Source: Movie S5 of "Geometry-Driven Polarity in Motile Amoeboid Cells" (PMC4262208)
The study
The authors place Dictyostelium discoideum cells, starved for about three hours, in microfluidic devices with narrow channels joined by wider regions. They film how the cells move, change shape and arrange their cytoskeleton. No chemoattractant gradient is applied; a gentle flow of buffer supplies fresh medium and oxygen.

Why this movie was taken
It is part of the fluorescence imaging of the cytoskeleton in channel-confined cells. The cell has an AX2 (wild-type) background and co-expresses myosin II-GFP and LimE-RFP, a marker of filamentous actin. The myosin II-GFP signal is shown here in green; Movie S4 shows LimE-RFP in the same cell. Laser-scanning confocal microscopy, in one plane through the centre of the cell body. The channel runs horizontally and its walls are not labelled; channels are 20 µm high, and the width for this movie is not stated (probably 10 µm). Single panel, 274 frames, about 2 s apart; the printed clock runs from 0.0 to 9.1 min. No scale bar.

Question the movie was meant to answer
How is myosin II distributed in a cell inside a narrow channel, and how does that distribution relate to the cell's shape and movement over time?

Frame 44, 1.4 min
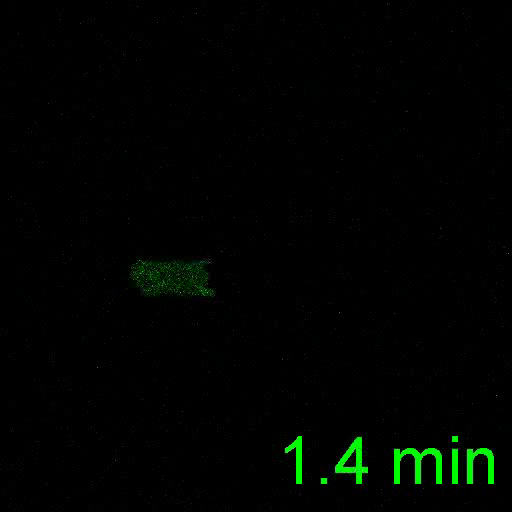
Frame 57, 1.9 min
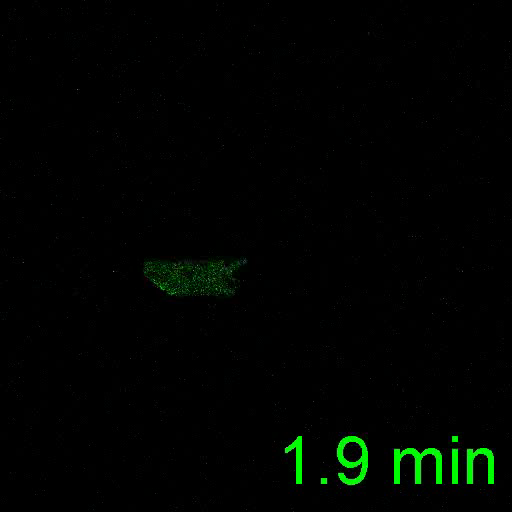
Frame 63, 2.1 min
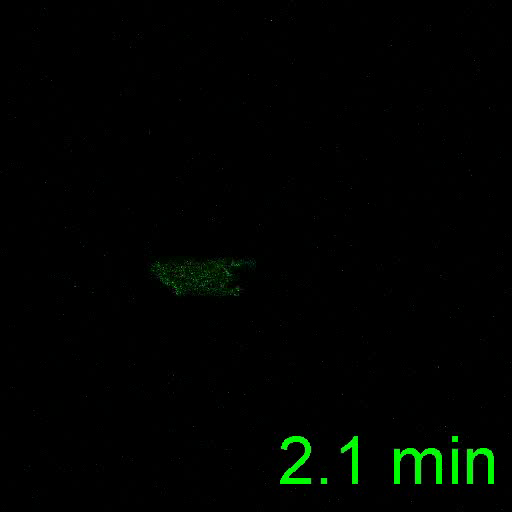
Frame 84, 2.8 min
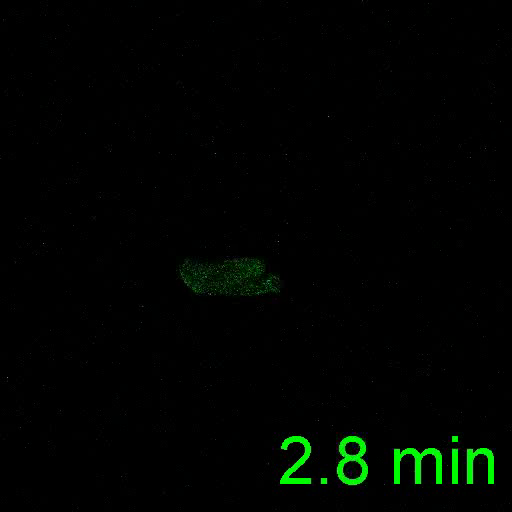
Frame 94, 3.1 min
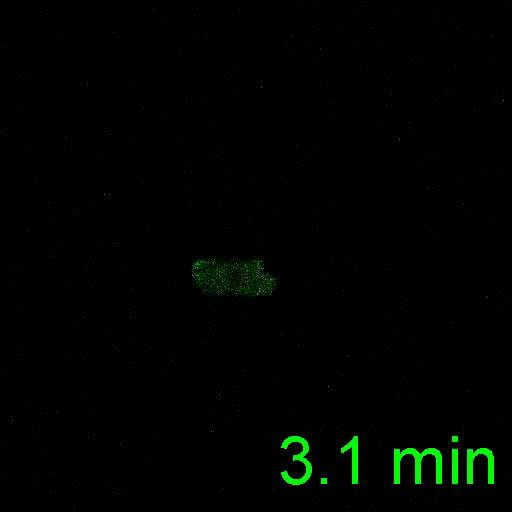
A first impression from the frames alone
Sudden cleft filling between prongs may be blebbing, so the front may alternate between actin-driven prongs and pressure-driven jumps. Seen: the front often forms one or two wall-hugging prongs with a concave face between or beside them. That face then jumps forward and fills the cleft within a few seconds (about 1.4-1.5, 2.2-2.3, 3.8-4.0, 5.1-5.2 and 8.1-8.3 min). At 3.9-4.0 min the jump takes about 4 s. Several young pseudopods look like a rounded knob on a narrower neck (2.6-2.8 and 4.1 min). At about 4.6-4.7 min the body front starts to jump while the old strand is still extended, so draining of that strand cannot supply the whole movement. Established: Dictyostelium under mechanical resistance makes blebs, which depend on myosin II and tend to arise at concave membrane beside pseudopods. Inference: wall-side pseudopods may create the concave cortex from which a bleb is launched, giving a repeated pseudopod-then-bleb cycle. The notes attribute the filling to cytoplasmic flow plus actin and do not consider detachment of membrane from cortex. Ordinary broad actin protrusion at 2 s sampling could look the same.

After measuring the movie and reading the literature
Cleft filling is gradual; no bleb shown
In one channel-filling amoeba the hollow front between wall-hugging prongs mostly fills step by step over several seconds without a visible leftover actin layer, so pressure-driven blebs are not shown, although rare ones cannot be ruled out at this frame rate.

The claim needs three tests. A membrane marker and faster imaging are not available. A search for an actin scar in the paired LimE movie could be run and came out against the claim. A myosin II-null comparison was possible only in part. Everything below concerns one wild-type cell.

A Dictyostelium cell filling a channel sends prongs along the walls and leaves a hollow front that is later filled. The first reader proposed that filling is sudden and could be a bleb, where pressure lifts membrane off its cortex. The shape cycle is real in both channels, and in one event the body front advances before the old strand drains.

Suddenness is not borne out. In 5 of 5 named intervals that I could track as a fill, the face advances over three or more frames, with no median step above 0.84 um/s. Published confined blebs expand within about 1 s and leave a scar for seconds. A search sensitive to 2 um one-frame bumps (40 of 40 injected) gave seven steps. Three are joins to a prong ahead and two more are partly joins; frames 77 and 155 remain as fast advances.

No scar appears on average: 0 of 22 fast events exceed the range of slow ones, and the mean is -0.028 +/- 0.035 where an added arc of 20% body signal would give 0.119. The test is weak for single events, since that arc is caught in only 2 of 22. Thus a minority of blebs could hide. At the clearest rapid fills the new edge itself carries LimE, as a rim at frames 78-80 and as lobes joining into a crescent at 163-166.

Several measurements go the other way. Fast new area is LimE-poor while GFP fills it. LimE ahead of the old edge starts at about 0.3 of body at frames 77 and 155 and then rises. Single-frame face speed has a longer tail than the tips. The myosin II-null cell advances smoothly, at most 0.16-0.19 um/s over 8 s, but it shows no prongs or clefts in the frames viewed, so it does not test cleft filling.

The paper already plots alternating corners and sideways protrusion waves, with periods from 9 cells. Such waves can close the cleft without blebs. Blebs at concave pseudopod flanks are known, and blebs in 5 um channels occur in 3 of 36 cells. I put actin-based filling without blebs at 70%, a few isolated blebs at 20%, and repeated blebbing at 10%. Seen: timing and marker patterns. Untested: membrane detachment and driving force.

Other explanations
(a) Repeated blebs, about 10%. Published confined blebs expand in about 0.2 to 1 s and leave a scar for a few seconds (PMC5051935). 5 of 5 trackable fills are slower and the mean scar is absent. Cortex can rebuild in under 1 s, so LimE at the new edge does not exclude a bleb.
(b) Isolated blebs, about 20%. Two candidates remain of seven detections: frames 77 and 155. Scar measure at frames 77 / 155 is -0.02 / 0.03 at lag 1 and -0.08 / 0.04 at lag 2, but such a single-event measure has little power.
(c) Drainage of a retracting prong: cannot be the whole source in the 136-146 event; otherwise not measured.
(d) Artefact: mask joins (frames 127, 164, 234; partly 163, 238), video compression blocks, and lobes entering the single confocal plane.

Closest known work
Nearest: PMC7849737 (opened). Dictyostelium in channels 5 and 2 um wide; blebs in 3 of 36 and 16 of 35 cells, a minority mixed with pseudopods, stepwise front kymographs, myosin II at the front in 2x2 um. Same: blebs and pseudopods in channel-confined cells. Differs: tighter, and jumps faster than the 3 s frame.
PMC5051935 (opened): blebs with F-actin scars in 1.7-3.8 um high channels, very few at 3.8 um.
PMC5532237 (opened): blebs arise from concave flanks of pseudopods; cites Tyson et al. 2014 on their cooperation (original not opened, not found by search). The proposed mechanism is therefore published for cells under agarose.
PMC7007555 (abstract only): load shifts cells to blebs.
Left as new: only whether it also happens without chemoattractant in a roughly 10 um channel, which these movies do not show.

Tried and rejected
Fixed-lag scar measure: replaced because the slow edge still lies at the test site; matched-distance version with injected arcs used, then per-event power checked. Event bins are 4 frames wide and may not be fully independent.
Myosin II-null: step counts and concavity in a check are invalid (holes in the dim interior); filled masks still give spurious detections at frames 74 and 108 (29 px at 108). The outer edge is smooth (4-frame maximum 0.16 um/s at lower thresholds, 0.19 at threshold 8). This smoothness fits a myosin-dependent jump and so counts on its face against my reading, but the frames viewed show no prongs or clefts, it is 1 cell, and its frame interval and scale are assumed.
LimE-only edge lost dim prongs; mid-front values up to 3.9 um/s in a check are prong joins.
The first draft's claim that the face is no faster than prongs held over 8 s windows only and is narrowed here.

